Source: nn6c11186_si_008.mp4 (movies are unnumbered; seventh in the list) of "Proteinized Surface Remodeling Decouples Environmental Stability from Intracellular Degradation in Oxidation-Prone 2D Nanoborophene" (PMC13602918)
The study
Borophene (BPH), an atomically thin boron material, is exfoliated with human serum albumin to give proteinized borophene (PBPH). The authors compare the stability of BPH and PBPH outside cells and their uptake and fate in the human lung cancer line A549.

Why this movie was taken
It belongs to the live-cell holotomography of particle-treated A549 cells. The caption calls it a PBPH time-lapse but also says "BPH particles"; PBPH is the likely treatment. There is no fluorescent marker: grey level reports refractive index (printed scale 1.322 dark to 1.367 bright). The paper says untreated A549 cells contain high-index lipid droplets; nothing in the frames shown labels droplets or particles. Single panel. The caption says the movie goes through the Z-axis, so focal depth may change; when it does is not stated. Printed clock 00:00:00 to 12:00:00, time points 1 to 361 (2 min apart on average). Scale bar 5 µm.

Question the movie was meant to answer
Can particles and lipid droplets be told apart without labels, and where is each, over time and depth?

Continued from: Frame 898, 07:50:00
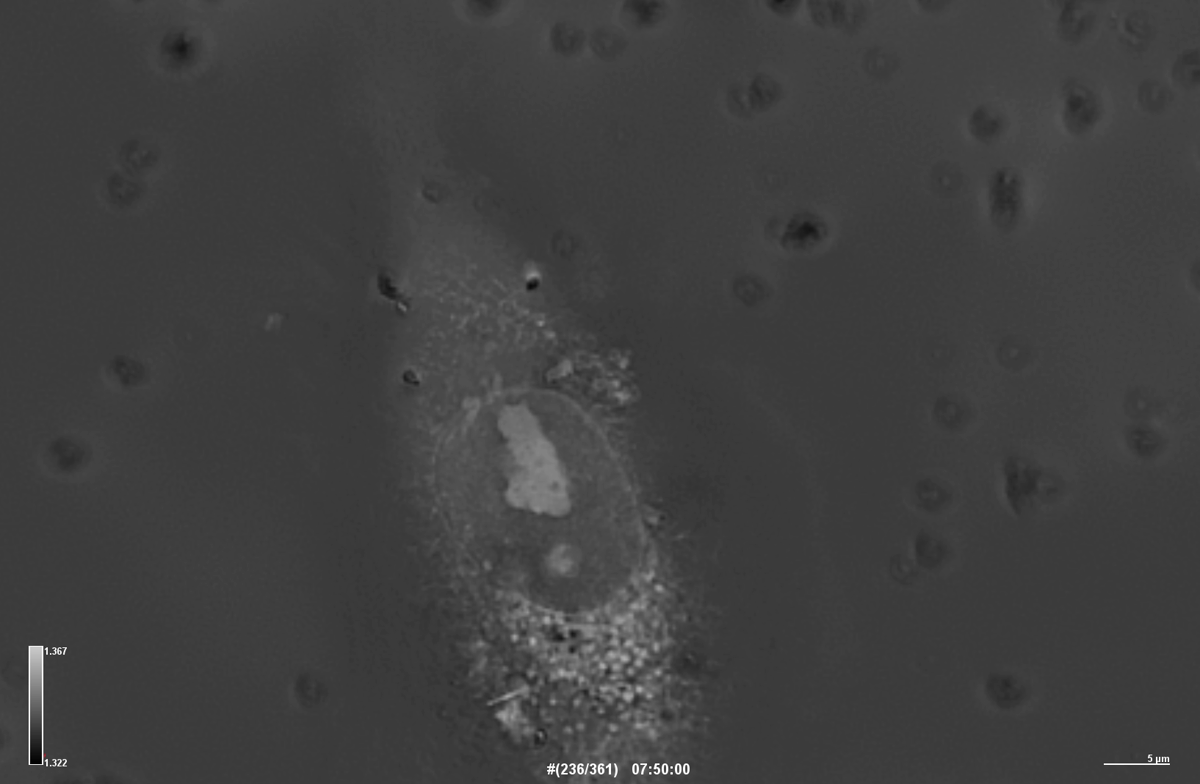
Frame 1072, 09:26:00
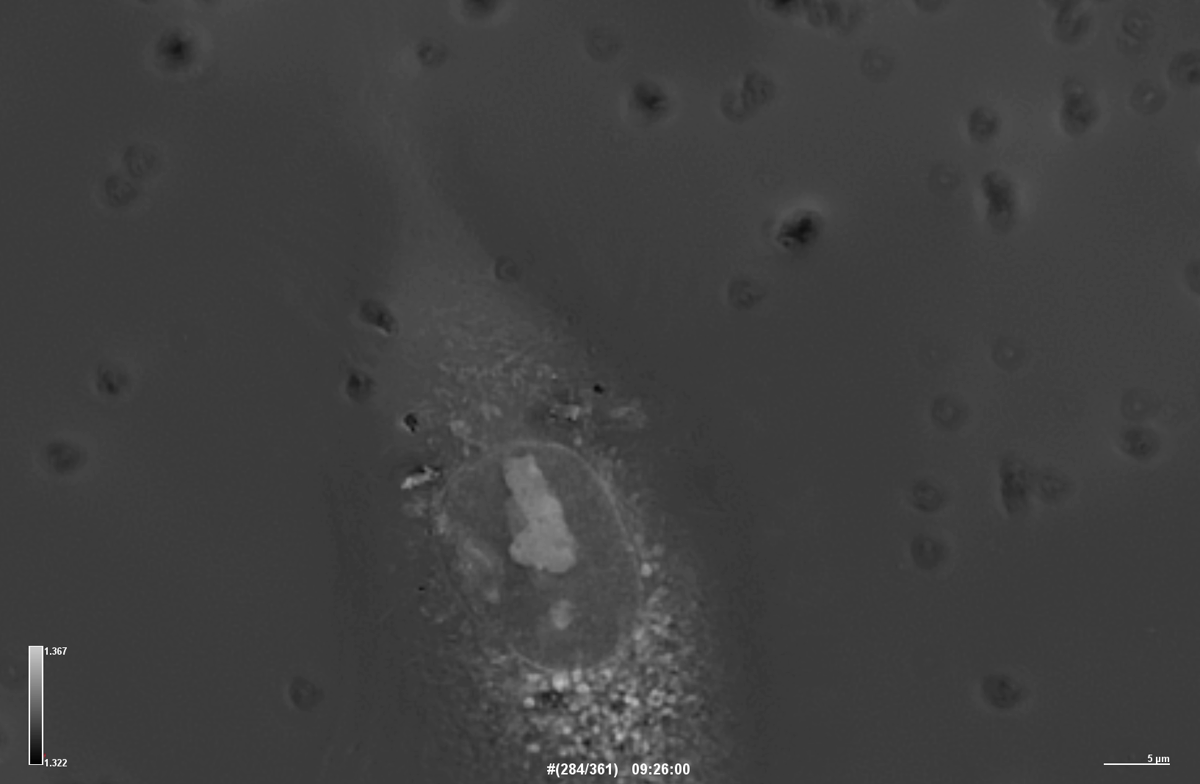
The cell resumes migration after its pause: the nucleus moves about 3 µm toward the protrusion past settled particles, nearly all between 08:30 and 09:12, then stalls again. Probable droplets and mitochondria-like threads advance with it as the rear cytoplasm narrows, consistent with episodic rear contraction and release.

The rod and clump go the other way. The rod turns by roughly 60° by 08:22 and reaches the nuclear flank by about 08:50; an elongated bright streak can then be followed in steps until it overlaps the nuclear margin at 09:26, about 10 µm rearward of the start. A second bright aggregate at the flank slips about 5 µm rearward between 09:04 and 09:26. Rearward flow of dorsal cortex would explain both; in fibroblasts, beads bound to the lamellipodial surface are carried rearward by actin (PMC5299216). This makes surface attachment likelier than I suggested, though transport after uptake remains possible. The droplets stay packed ahead of the nucleus, so motion and shape help separate the two.

A dark sphere nearly 2 µm wide reappears among the droplets at 08:30, 08:42 and 09:08-09:16, so its absence at 07:50 was weak evidence against a persistent vacuole. A third, fainter nucleolus-like body shows beside the small one at 08:06-08:42, so my count of two was probably limited by focal plane.

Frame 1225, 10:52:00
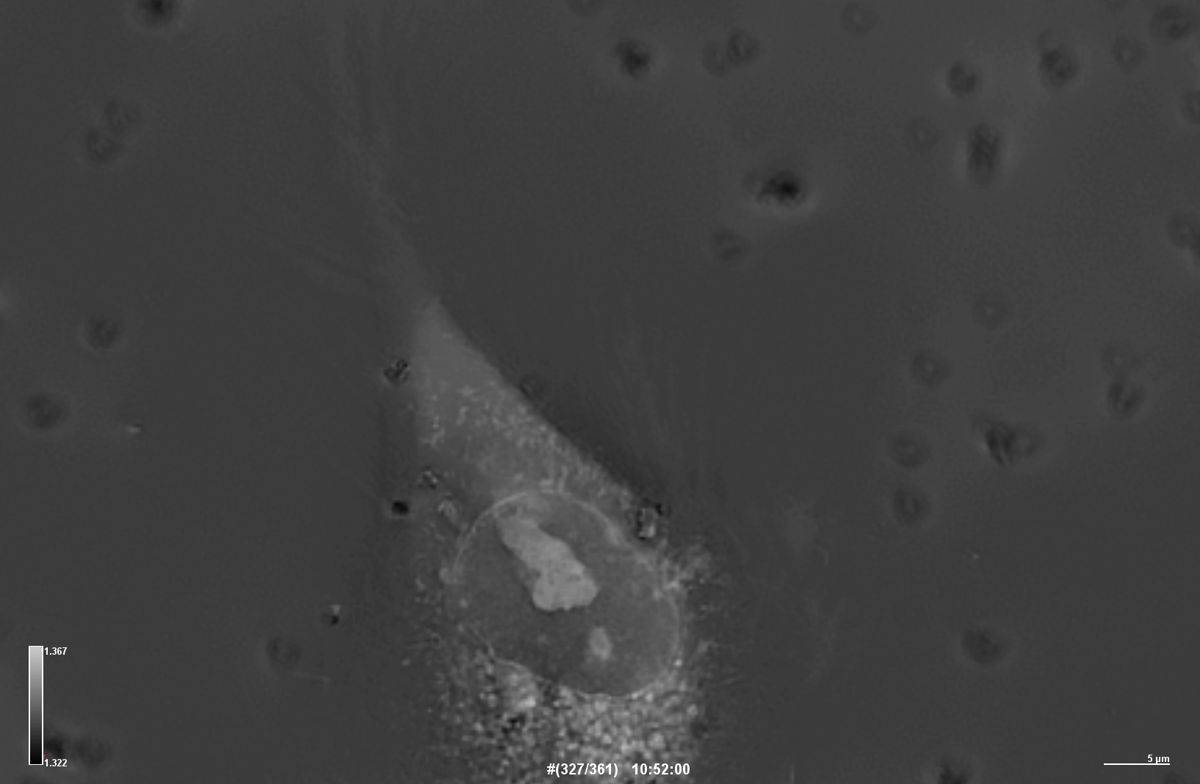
The cell makes its clearest retraction yet. Past settled particles, the nucleus advances about 6-7 µm toward the protrusion, mostly between 09:54 and 10:38 (roughly 8 µm/h), then stalls. Meanwhile the rear cytoplasm draws into a taut cone with a thin tail and fine, fanning threads, probably retraction fibres on adhesions not yet released. Actomyosin contraction probably drives this. The nucleus stays in interphase, while both nucleoli turn together by about 15°, so rotation resumes.

A dark aggregate on the rear flank, if it is the same one throughout, moves forward with the retracting margin, mostly after 10:24, so it is probably attached there. Bright material at the nuclear flank is left behind as the nucleus passes; its blurring over a sharp nucleus at 09:40-09:54 places it above or below, not inside.

A smooth 2 µm dark sphere stays among the droplets just ahead of the nucleus from 09:40 until about 10:14, advancing with them, which supports a persistent vacuole inside the cell.

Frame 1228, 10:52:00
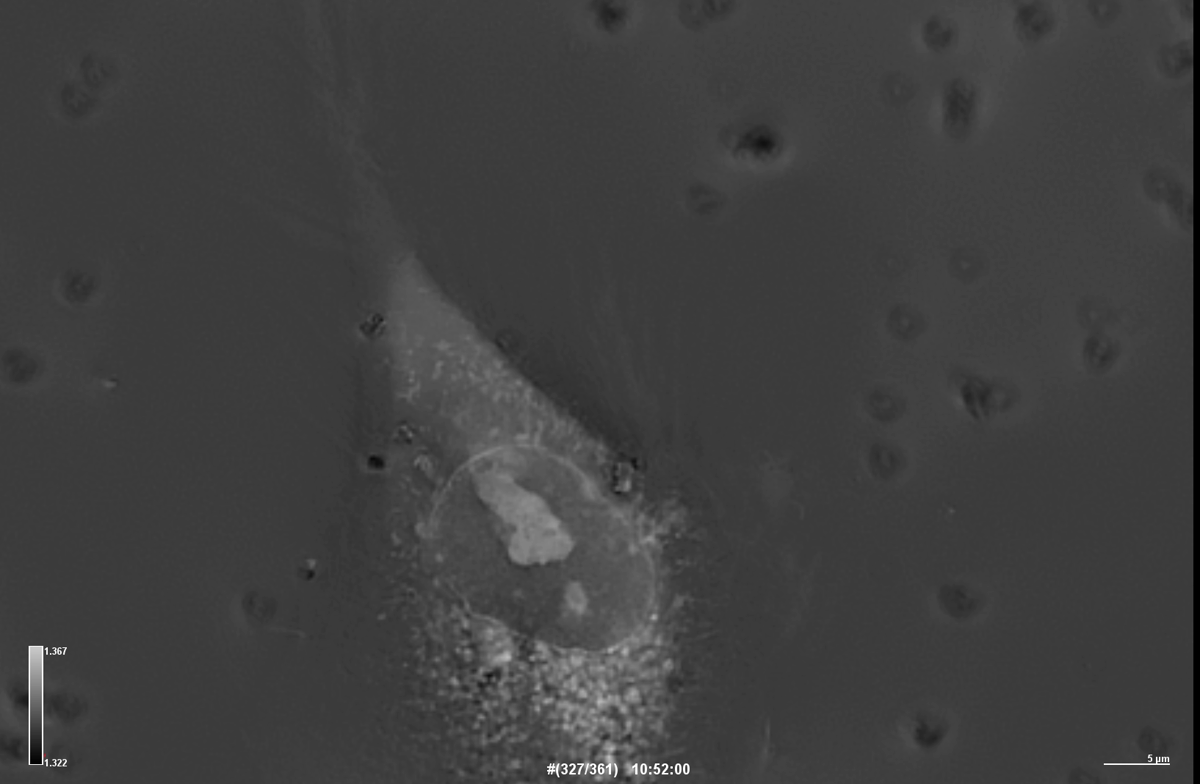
The cell does not change here: the clock stays at 10:52:00, and the nucleus, nucleoli, tapering rear, flank aggregates and settled particles all shift together by the same amount. This is the view panning at one time point, so it adds nothing to the migration or to the nucleus's turning.

The pan does bring more of the cytoplasm ahead of the nucleus into view. Probable lipid droplets, mostly under about 1 µm across, fill it densely up to the nuclear envelope, while the rear cytoplasm holds mainly sparse short threads and specks, probably mitochondria. The store therefore remains polarised toward the protrusion at this depth. A larger bright patch sits where the envelope bends inward; it could be clustered droplets pressing on the nucleus or particle material, and index alone cannot decide. Small dark spots lie among the droplets, but no clear 2 µm sphere is visible. The irregular, mixed bright-and-dark aggregates stay confined to the flanks, so shape and location still separate them from droplets better than brightness does.

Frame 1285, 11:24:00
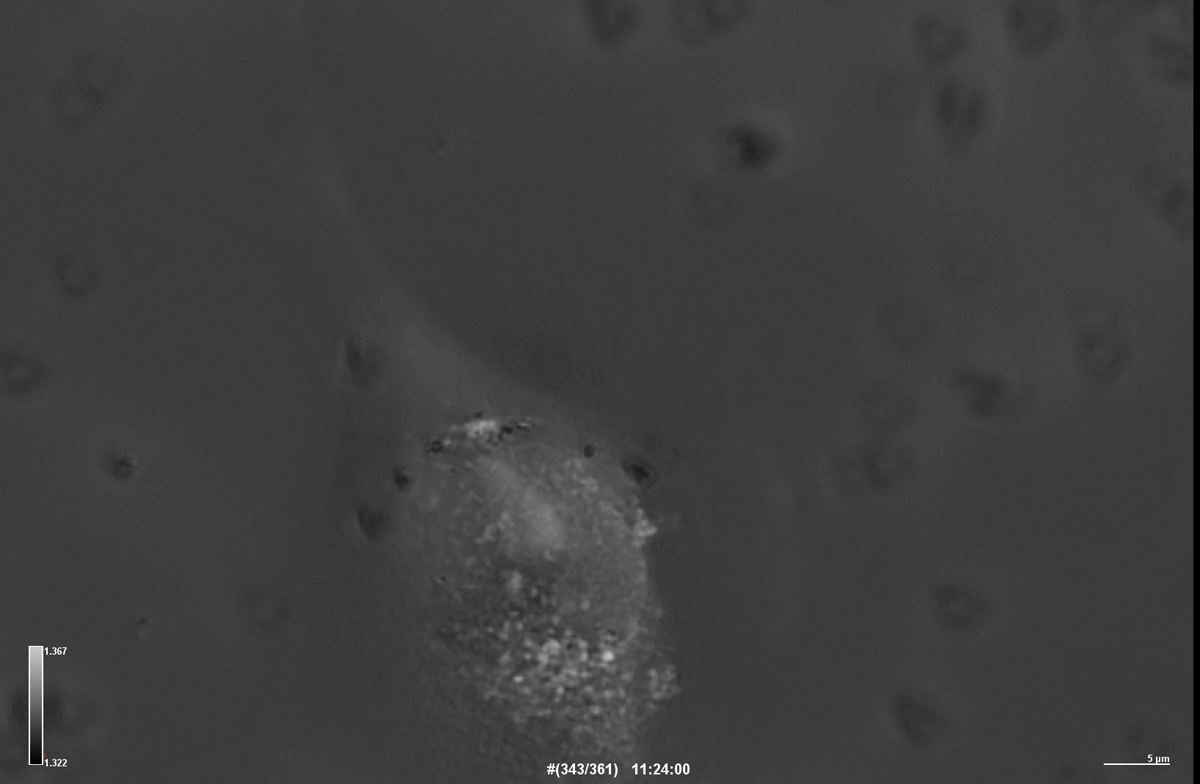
The cell's advance pauses: its nucleus barely moves past the settled particles, while one flank aggregate moves about 3 µm forward along the rear cone, mostly after 11:10. Rear retraction therefore probably continues, if that aggregate is attached to the margin.

Focus rises to the dorsal side, so the envelope and substrate blur, and the particle load comes into view. A bright-and-dark clump and a roughly 3 µm rod, probably the earlier pair, sit at the cell's rear shoulder. The rod swings while the clump stays put, including by about 70° between 11:14 and 11:20. Such free pivoting suits a particle tethered outside, nudged by membrane or fluid, better than one in a tight endosome, but does not prove it. My remark that aggregates stay confined to the flanks held only for the lower plane.

At 11:18 a mottled bright clump about 4-5 µm wide comes up against the flank beside the droplets and stays there; a similar one lay far out in the medium at 11:16, so drifting material probably landed and stuck. From 11:00 a bright elongated body about 3 µm long also lies above the nucleus, between the large nucleolus and the droplets. It is not the small nucleolus, which is still faintly visible elsewhere at 11:00, and could be a particle or clustered droplets. Round, probable droplets remain concentrated ahead of the nucleus.

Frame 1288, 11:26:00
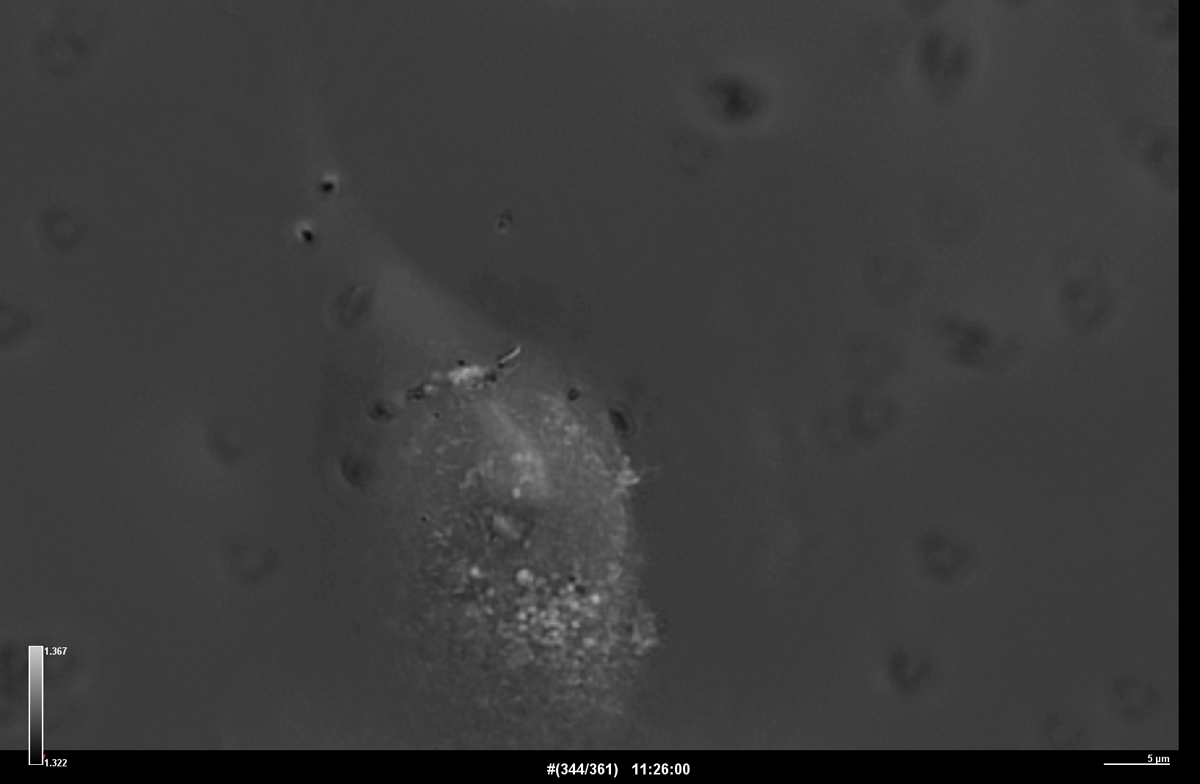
The cell stays in place for these two minutes: its nucleolus, bright clump and most flank aggregates shift with the settled particles, so the view moved rather than the cell. Only part of the particle load moves against it. The rod swings another 40-50° beside the steady clump and turns from mostly dark to bright, supporting a loose tether at the surface and showing that apparent index depends on a particle's orientation or depth. One flank aggregate also slips about 1.5 µm rearward, if it is the same body, perhaps with cortical flow.

Two sharp dark bodies with bright rims appear beside the rear tail while other sharp specks vanish. They are probably suspended aggregates entering focus; contact with the tail is unproven.

Probable droplets resolve as rounder granules ahead of the nucleus, and a few granules and short threads sharpen over it. A slight focal change explains this better than new lipid, although droplets may also be jostling.

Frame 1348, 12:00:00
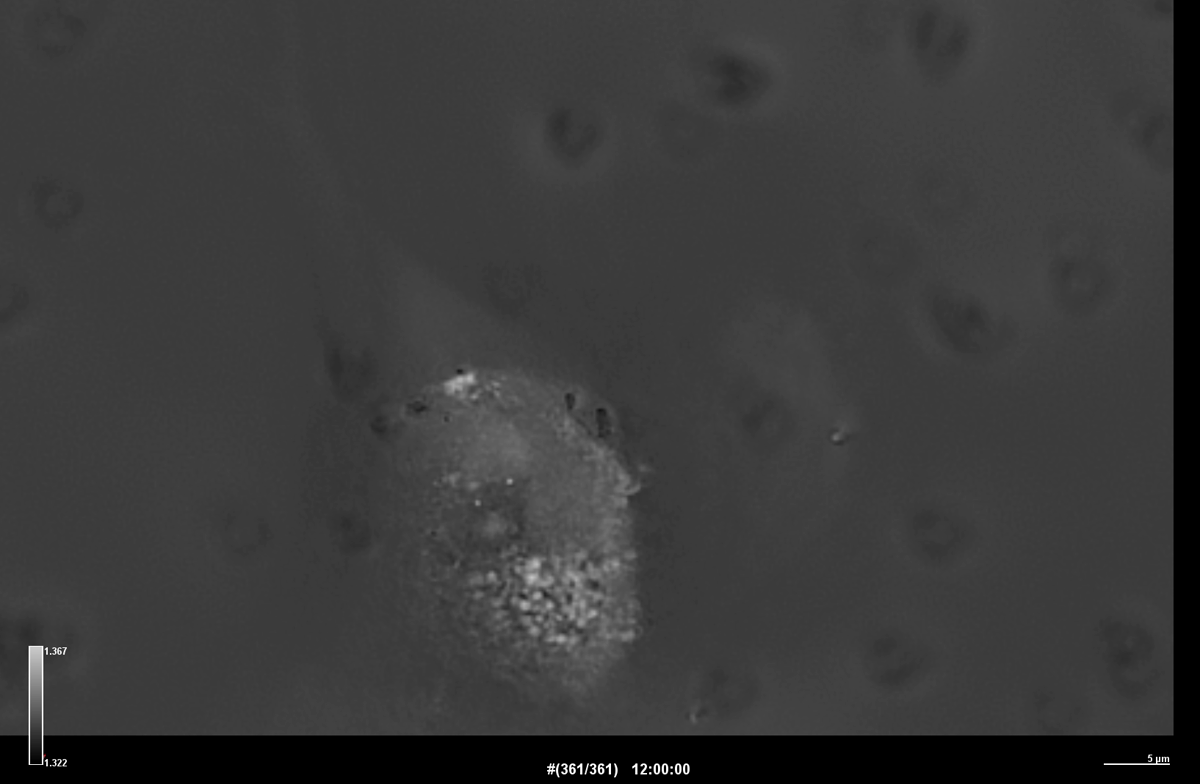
The cell shifts forward again in a small step: the bright clump and the spiky flank move about 2 µm toward the protrusion past settled particles, mostly after 11:38, while the centre of the droplet field moves less than 1 µm. The rear is therefore probably still contracting towards the front, though changing focus blurs the droplet field's limits.

The rod swings back and forth through roughly 70-80° beside the clump until 11:56, then is missing at 12:00. It may have detached, tilted or left the plane. Reversible swinging further favours a loose surface tether over motor-driven transport. The bright body above the nucleus, ahead of the large nucleolus, persists but looks rounder and less distinct; its identity stays open.

A bright body about 4 µm long appears clearly outside the cell at 11:42, and a similar one elsewhere at 11:48, with neither in view between. As floating aggregates or debris, they are again as bright as droplets, so high index alone cannot identify lipid.

Probable droplets thin at 11:42-11:48 and return packed by 12:00, again through focus. The movie ends with the cell attached and its droplet store polarised; particle association is well supported, internalisation is not.

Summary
An attached A549 cell polarised, migrated and carried a persistent store of probable lipid droplets, with particle aggregates on or near its surface. It began broadly spread, with droplets on one side of the nucleus, and ruffled actively by 01:10. By 02:46 one main protrusion had formed on the droplet-rich side. Its nucleus turned by 45-50°, mostly in a few minutes around 02:20, turned back by about 50° by 03:44, and kept rocking. From about 05:12 the cell advanced in steps (clearest at 09:54-10:38, 6-7 µm) while its rear narrowed to a cone and thin tail by 10:52. Actin assembly in front and actomyosin contraction behind probably drove this. Droplets seemed to thin whenever focus rose and returned when it fell (04:42, 07:50, 12:00), so lipid loss is not shown. Flank aggregates were sharp mainly in high planes, placing many dorsally. The nucleus stayed in interphase throughout, with no visible sign of death.

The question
Partly. Shape, position and motion separate most particles from probable droplets. Droplets are round, bright, mostly under 1 µm and packed ahead of the nucleus (00:00, 06:14, 10:52). Particles are irregular, mixed dark and bright, lie outside the cell or on its flanks, and sometimes move against the cell's advance. Index alone fails: a particle can turn bright (11:26), mottled clumps as bright as droplets drift outside the cell (02:42, 11:48), one probably lands on the flank (11:18), and a smooth 2 µm dark sphere, followed along the nucleus at 04:40-05:04, is probably a vacuole. Depth separates many settled particles from dorsal ones (03:48, 06:14), but unmarked focal changes prevent reliable tracking. Thin-rimmed vesicles (03:08, 05:36) could be macropinosomes, but none clearly holds a particle, so uptake is not demonstrated. No label confirms lipid, and no untreated cell is shown for comparison.

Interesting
1. The nucleus swung about 50° one way and back before sustained migration. Competing dynein or actin forces may have rocked it while the cell polarised. The two swings are well supported; their cause and link to migration are guesses. Test: labelled nuclei and centrosomes, with dynein or myosin II inhibition.

2. A rod and clump travelled about 10 µm rearward between about 07:50 and 09:26, and a rod later pivoted at the rear. Rearward cortical flow could sweep aggregates to the back, delaying uptake. Confidence is fair for the travel and moderate for its being the same rod. Test: fixed-interval 3D tracking with membrane and actin markers, an outside-only particle stain and Arp2/3 inhibition.

3. Droplets already occupied the side that became the front and stayed ahead of the nucleus. The store may simply follow centrosome or microtubule polarity, or may supply fuel. The position is clear in this one cell; any function is speculative. Test: BODIPY and centrosome imaging in many migrating cells with and without particles, plus droplet depletion.

